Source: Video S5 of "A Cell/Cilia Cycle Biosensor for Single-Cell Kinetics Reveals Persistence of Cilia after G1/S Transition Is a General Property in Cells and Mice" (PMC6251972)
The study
The authors build a single reporter, Arl13bCerulean-Fucci2a, that labels cilia and cell cycle stage, and use it for live imaging in cells and mice.

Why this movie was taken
It is part of the tests of how actin affects primary cilia during serum starvation, which promotes ciliary growth. Cells are mouse NIH 3T3 fibroblasts with one stable copy of the reporter. Top row: control. Bottom row: CK-666, an ARP2/3 complex inhibitor (200 µM in the related figure). Each row has three side-by-side fields. Cyan is ARL13B-Cerulean (ciliary membrane). Nuclei are magenta or yellow, presumably mCherry-hCdt1 (G1) and mVenus-hGem (S/G2/M); the colour key is not stated. Clock 00:20 to 04:10 hr, apparently hours:minutes, about 10 min per frame. The top left field is black by the last frame. Scale bar 20 µm.

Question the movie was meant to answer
How do the shape of each cilium and the ARL13B-Cerulean signal along it change over time, and does this differ between control and CK-666?

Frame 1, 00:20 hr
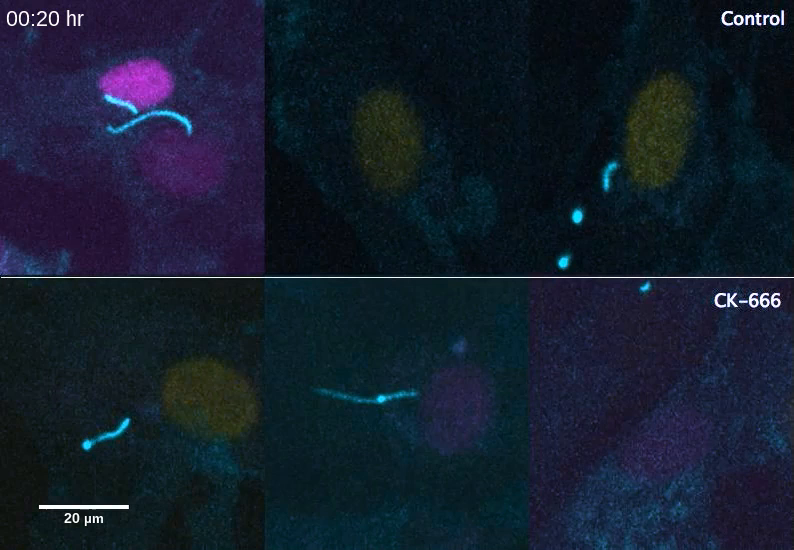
Each serum-starved fibroblast can build a primary cilium: a microtubule axoneme grown from the mother centriole and sheathed in membrane carrying the GTPase ARL13B, here fused to Cerulean. Intraflagellar transport supplies and recycles its contents, so length reflects a balance of assembly, disassembly and membrane loss. The Fucci half of the reporter marks cell cycle stage, presumably hCdt1 for G1 and hGem for S/G2/M. ARP2/3 nucleates branched actin. In other cells its inhibition lengthens cilia [PMC11724091, PMC5379941], and actin polymerised inside the cilium drives the shedding of ciliary tips [PMC8789910]. CK-666 tests whether removing ARP2/3 activity changes ciliary growth, shape or membrane distribution.

At 20 minutes, the cells already differ widely within each condition. In one control field, two probable G1 nuclei lie beside cilia of roughly 8 and 21 µm, the longer one gently curved and fairly evenly labelled. Another control cell, probably in S/G2/M, has a short, hooked cilium with two separate ARL13B-rich spots nearby, which could be shed membrane or other short cilia. Under CK-666, one cilium ends in a bulb and another, over 20 µm long, carries a bead partway along, so ARL13B is locally concentrated there, perhaps in membrane swellings or cargo. The remaining control nucleus has no clear cilium. In the remaining CK-666 field, the clear nucleus has none either, but a bright rod of about 2 µm well away from it is probably a neighbour's short cilium.

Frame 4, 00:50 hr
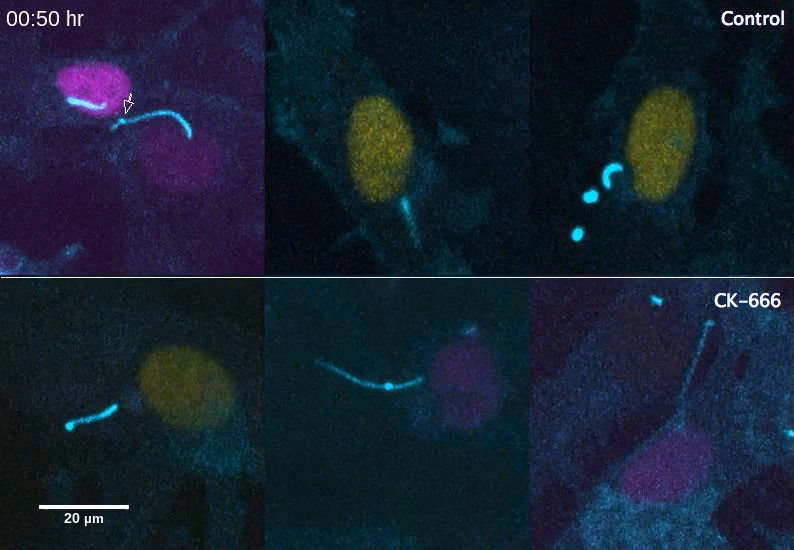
The long control cilium is concentrating ARL13B near one end. Its shaft was smooth at 40 minutes, but by 50 minutes a bead sits at a kink about 2-3 µm from the thinner, probably distal end. This could be a membrane swelling, or a pinch preceding tip loss, but nothing has detached. The bead on the long CK-666 cilium stays about 8 µm from the nuclear end while the free end flexes. Intraflagellar transport trains usually cross a cilium within a minute or so, so a lasting swelling fits better than one moving train. The bulbed CK-666 cilium straightens and keeps its terminal bulb.

At 40 minutes a roughly 10 µm control cilium and a faint, tipped CK-666 process, either a long cilium or a cell protrusion, come into view. Their nuclei brighten too, suggesting refocusing rather than growth.

In the remaining control cell, the cilium curls as both ARL13B-rich spots approach it, so this interval gives no support for fresh shedding.

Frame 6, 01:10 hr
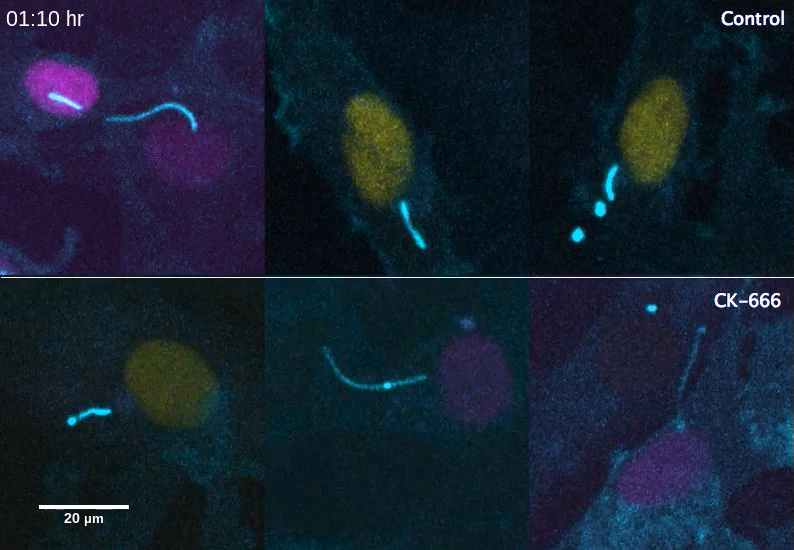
The long control cilium resolves the bead near its thin end without losing length: the bead is barely distinct by 1:00 hr and the shaft tapers smoothly by 1:10, still about 21-22 µm long. This argues against completed tip loss. A transient membrane swelling, or a kink seen in projection, fits better, although ten-minute sampling could miss a very small vesicle. Its neighbour meanwhile migrates away, its nucleus now 17 µm from where it was at 0:20. The 8 µm cilium bends at 1:00 and straightens at 1:10 but travels with that nucleus without being drawn out.

The bulbed CK-666 cilium bends, and a dim neck now separates its bulb from the shaft. ARL13B-bearing membrane may be thinning there, perhaps before scission, but the bulb stays in place. The neighbouring long CK-666 cilium keeps its bead while its free end curves further, so the bead behaves as a stable membrane domain.

The hooked control cilium uncurls, and the nearer ARL13B-rich spot shifts into line with it while the farther one barely moves. A thin unseen tether is possible. The other control cilium brightens, mainly distally, at roughly constant length, through either ARL13B entry or movement into focus.

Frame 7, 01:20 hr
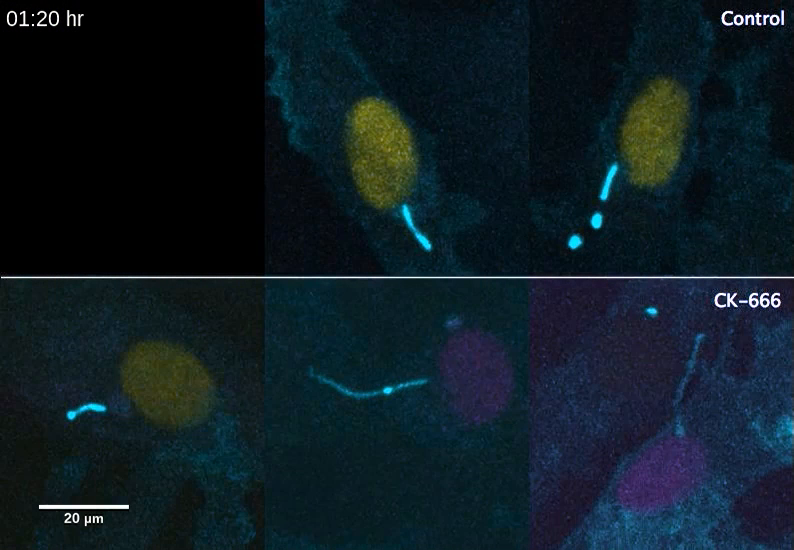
The bulbed CK-666 cilium keeps its terminal membrane swelling attached. The dim neck seen at 1:10 fills in, so ARL13B signal again runs from shaft to bulb, which weakens the reading of imminent scission. Membrane may have flowed back into the neck, or the bend may only have made it look thin. The neighbouring long CK-666 cilium swings its free end outward by several micrometres with no clear length change, while its bead stays about 8-9 µm from the nuclear end. The axoneme therefore bends around a stable ARL13B-rich domain.

The short control cilium straightens as the nearer ARL13B spot moves 2-3 µm farther from its tip. The farther spot shifts less, and both stay roughly in line with the shaft. That argues against a short, rigid link, though a flexible tether or separate membrane bodies remain possible.

Recording of the long control cilium has stopped, so its later fate is unknown.

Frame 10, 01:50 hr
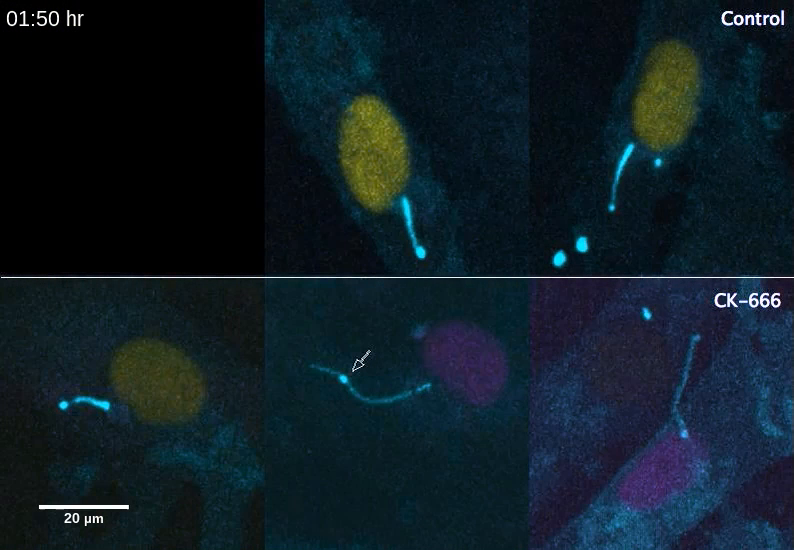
The long CK-666 cilium redistributes its ARL13B concentration. The bead, about 9 µm from the nuclear end through 1:30, lies more than 20 µm along the shaft by 1:40 and within about 8 µm of the free end at 1:50. This corrects the stable-domain reading: a mobile membrane bulge or cargo cluster may pause and then travel distally. Known intraflagellar transport speeds could cover this distance well within ten minutes, but loss of one bead and formation of another remains possible.

The once-hooked control cilium extends progressively from about 8 to 15 µm, tapering to a small terminal bead. Its tip barely moves while its base follows the retreating nucleus, so stretching or unfolding toward the focal plane may contribute alongside growth. Its separate ARL13B bodies move farther away, weakening a tether; a new spot beside the nucleus has no visible origin.

The other control cilium now forms a terminal bulb, showing that bulbs do not require ARP2/3 inhibition. The bulbed CK-666 cilium's neck thins again without scission.

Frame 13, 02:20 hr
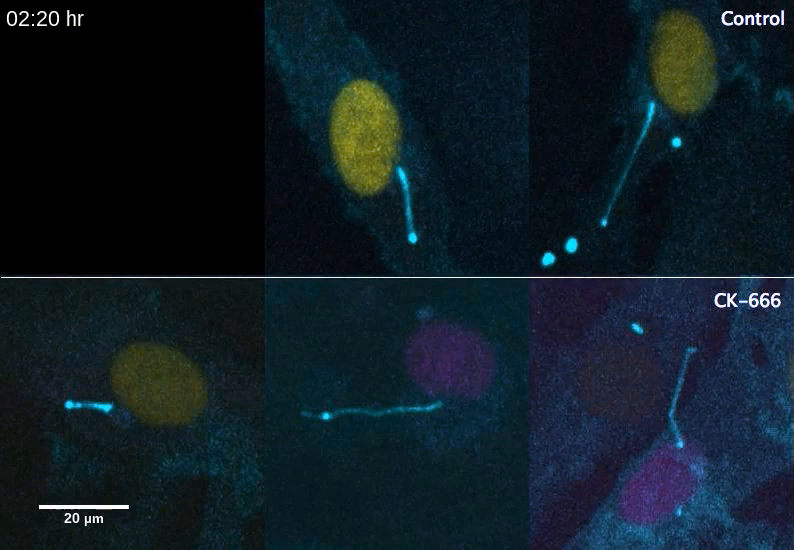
The bead on the long CK-666 cilium appears to travel in both directions, so the earlier distal-only reading needs revising. It sits about 21 µm from the nuclear end at 1:50, 13 µm at 2:00 and 8 µm at 2:10, then lies within 6 µm of the free end at 2:20. Cilium length stays near 30 µm, so cargo or a membrane bulge probably moves retrograde and then anterograde along the axoneme. Turnover of several beads between samples remains possible.

The once-hooked control cilium nearly doubles, from about 15 to 28 µm, while its distal shaft thins and dims. Its base retreats about 9 µm with the nucleus and its tip advances only 3–4 µm. This suggests that stretching or membrane tethering from an anchored tip accompanies any axonemal growth. The small ARL13B spot moves with the nucleus, suggesting attachment to the same cell.

Terminal bulbs persist in both conditions; the other control's neck dims at 2:00, then refills without scission.

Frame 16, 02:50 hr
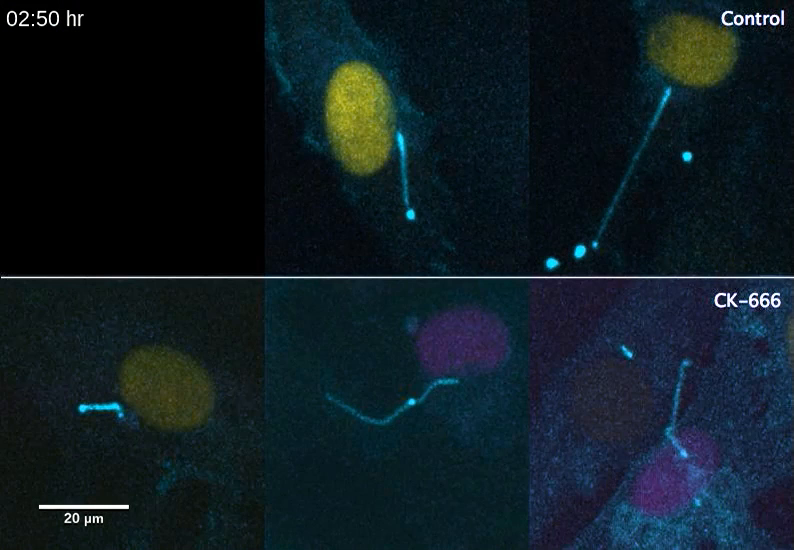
The once-hooked control cilium keeps lengthening, from about 28 to 38 µm, with its distal shaft dim and narrow. The tip moves first, advancing nearly 4 µm by 2:30 and then slowing as it nears the separate ARL13B-rich bodies, while the base keeps retreating with the nucleus. At roughly 20 µm/h this far exceeds usual axoneme growth, so a thin membrane tether probably makes up part of the length, although tip advance means base retreat alone cannot explain it. The small spot beside the nucleus now separates from the base (10 to 15 µm), which weakens the earlier attachment reading.

In the other control, the bulb stays put from 2:40 to 2:50 while the base pulls away, adding 2-3 µm.

The bead on the long CK-666 cilium again appears to travel retrograde, from about 25 to 20 to 8 µm from the nuclear end, before edging back to 11. The axoneme bends into waves at roughly constant length, so bending and cargo movement continue despite CK-666. The bulbed CK-666 cilium hooks near its base but keeps its bulb.

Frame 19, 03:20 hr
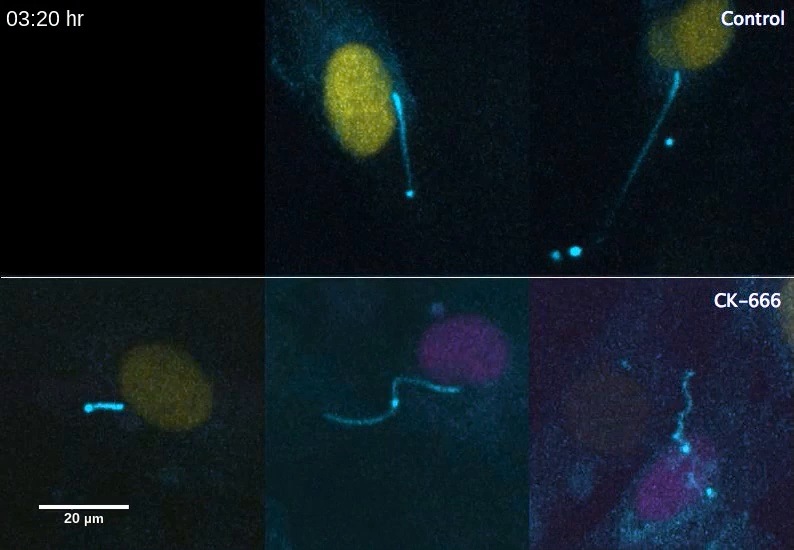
Both control cilia are being drawn out mainly from the base, so tension on an anchored or lagging tip now explains their lengthening better than fast axoneme growth. The bulb-tipped control extends from about 18 to 22 µm, most quickly from 3:00 to 3:10, when its base retreats but its bulb barely moves. The bulb then follows. Its bulb, steady in signal and size from 1:50 to 2:50, has lost about 40% of its ARL13B without a visible fragment. Membrane feeding into the shaft is possible, but Cerulean dims in several fields of both conditions around 3:00-3:10, so part of this loss is imaging.

The 38 µm control cilium reaches about 41 µm with a stalled tip, while its distal ARL13B and terminal bead fade. The same dimming, defocus or membrane thinning could explain this; nothing visibly detaches. Two overlapping nuclei now lie at its base, leaving its parent cell uncertain.

Under CK-666, the long cilium's bead moves outward, returns to the nuclear end by 3:10, then appears about 19 µm along at a sharp bend, supporting continued bidirectional transport or bead turnover. The bulbed cilium loses its basal hook, and its bulb dims at 3:00 but recovers by 3:20. The third field's process collects ARL13B at a bend about 5 µm from its bright nuclear end from 3:00, then buckles along its length at 3:20.

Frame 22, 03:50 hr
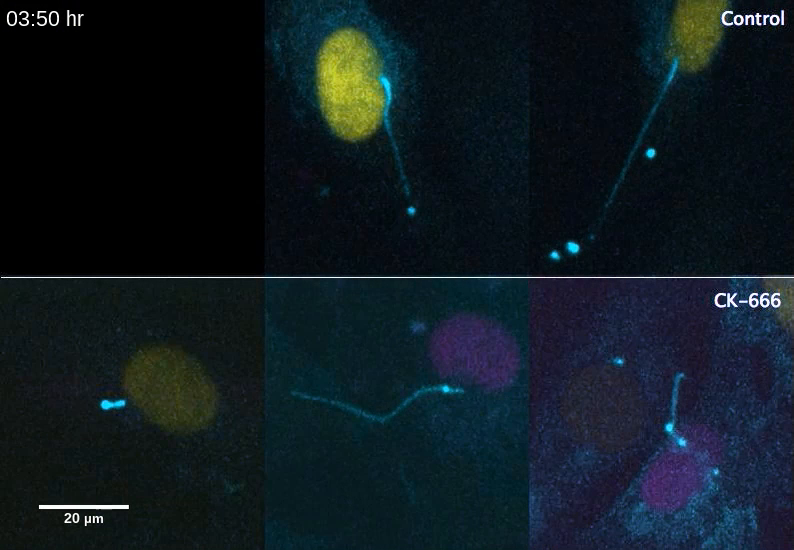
The bulb-tipped control cilium lengthens from about 22 to 30 µm, almost entirely after 3:30. By 3:40 its bulb has moved outward about 4 µm while its base retreats only about 2, so base-led stretching is not the whole story. Rapid membrane extension or an outward pull on the bulb is more likely than axoneme growth at this speed. The bulb loses little ARL13B during the 3:30-3:40 jump, so it did not visibly pay for it. ARL13B stays dense proximally, but the distal shaft is thin and the neck dims by 3:50, with the bulb still in line. The other control straightens to about 43 µm and its distal signal partly returns, so the earlier fading was probably not tip loss. The small ARL13B spot that had separated from its base now lies within about 4 µm of its shaft.

Under CK-666, the bulbed cilium shortens from about 9 to 5.5 µm with its bulb retained, through retraction or tilting. The long cilium's bend opens, exposing nearly 40 µm, and its bead returns near the nuclear end. In the third field, the process straightens distally while the ARL13B bead at its bend brightens further by 3:30 and then holds, marked by the authors' arrow at 3:40; nothing visibly separates.

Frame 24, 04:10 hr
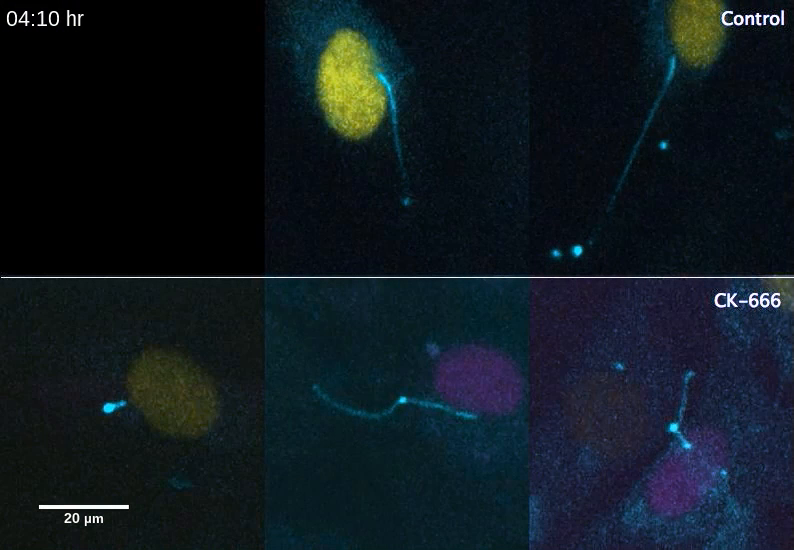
The long CK-666 cilium keeps carrying its ARL13B concentration along the axoneme. The bead reaches the nuclear end at 4:00, where the authors' arrow marks it, then lies about 17 µm out at a bend by 4:10. Transport of cargo or a membrane bulge in both directions still fits, though bead turnover could look the same. As the nucleus shifts about 6 µm, the base follows and the free end also moves, with length near 39 µm, so this tip appears free rather than anchored.

Rapid lengthening has paused in the controls, at about 29 and 45 µm. The first control's bulb loses nearly half its remaining ARL13B while the cilium no longer lengthens, so supply to a growing shaft does not explain the loss; defocus, bleaching or redistribution could. Its nucleus has roughly doubled its probable hGem signal since 1:00 at constant size, as in a cell advancing through S/G2 with its cilium still in place. The small ARL13B spot, about 3 µm from the other cilium's shaft at 4:00, moves off to about 6 µm.

The bulbed CK-666 cilium keeps its bulb as its shaft thins, and the third field's beaded bend persists. Beads, bulbs and thin necks thus continue with ARP2/3 inhibited; neither condition has shown clear scission, and so few cells cannot establish a difference.

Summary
In a primary cilium, an axoneme based at the centriole is wrapped in ARL13B-bearing membrane. Its shape reflects axoneme assembly, membrane supply, transport and mechanical pull. Here that membrane kept reorganizing. In controls, a long cilium gained a bead at 0:50 and lost it by 1:10 without visibly shortening, while its migrating neighbour carried an 8 µm cilium along without stretching it; that recording then ended. Another cilium formed a terminal bulb by 1:50 and extended from about 11 to 29 µm by 4:10 as its distal shaft thinned. A once-hooked cilium reached about 45 µm, with its base following the retreating nucleus and its tip also advancing. That is faster than usual axoneme growth, so stretching or membrane tethering probably contributed.

Under CK-666, a long cilium extended from about 24 to 39 µm, though bending and focus affect this estimate. Its single visible bead changed position repeatedly from 1:40, as bidirectional transport or bead turnover would produce. A bulbed cilium shortened after 3:20, and a third process became beaded at a bend from 3:00 and buckled at 3:20. No clear scission was seen.

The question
The movie answers this partly. Cilia in both conditions change shape and redistribute ARL13B within ten minutes. The two controls followed to the end straighten and lengthen, with dense ARL13B proximally and thin, dim distal shafts (2:20, 3:20, 4:10). The long CK-666 cilium bends into waves and carries a conspicuous ARL13B bead throughout, and a second process is beaded from 3:00. The difference is not categorical: a control cilium also beaded (0:50) and stayed curved, terminal bulbs occur in both, and one CK-666 cilium lengthened while another shortened. In other cells, ARP2/3 inhibitors lengthen cilia on average [PMC11724091, PMC5379941]. ARP2/3 activity is therefore probably not required for bending or redistribution, but with three fields per condition, one control lost early, and no pre-drug baseline, the movie cannot establish a drug effect.

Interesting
1. The bulb might store membrane, but the support is weak. The control bulb kept its ARL13B while its shaft lengthened by several micrometres (1:50 to 2:50), dimmed around 3:00-3:10 together with several other fields, and faded again after lengthening had paused (3:50 to 4:10). The CK-666 bulb gained signal as its shaft shortened (3:20 to 4:10). Confidence is low. Fast volumetric imaging with a second membrane marker and an axoneme marker could track membrane and axoneme separately.

2. Cell movement may draw out cilia. Control bases retreated with nuclei while tips lagged, especially from 1:50 to 3:20, suggesting adhesion or drag at the tip. Confidence is moderate: tip advance shows that this is not the whole cause, and the 8 µm cilium on a cell migrating 17 µm was not stretched (0:20 to 1:10), so movement alone is not enough. Laser-cutting the shaft and watching for recoil, or confining cells on micropatterns, would test it.

3. Cilia may persist and lengthen outside G1. Both lengthening control cilia lay beside nuclei with probable hGem signal, despite serum starvation, and in the bulb-tipped cell that signal roughly doubled from 1:00 to 4:10 at steady nuclear size, while it stayed nearly flat in the other control and in the bulbed CK-666 cell. In the companion Video S4, nuclei with the presumed hCdt1 signal gradually gain this second one, as expected at the G1/S transition. Confidence is moderate for the bulb-tipped cell and low for the other, whose overlapping nuclei obscure the parent cell. EdU labelling, a PCNA reporter and tracking to mitosis would test this.

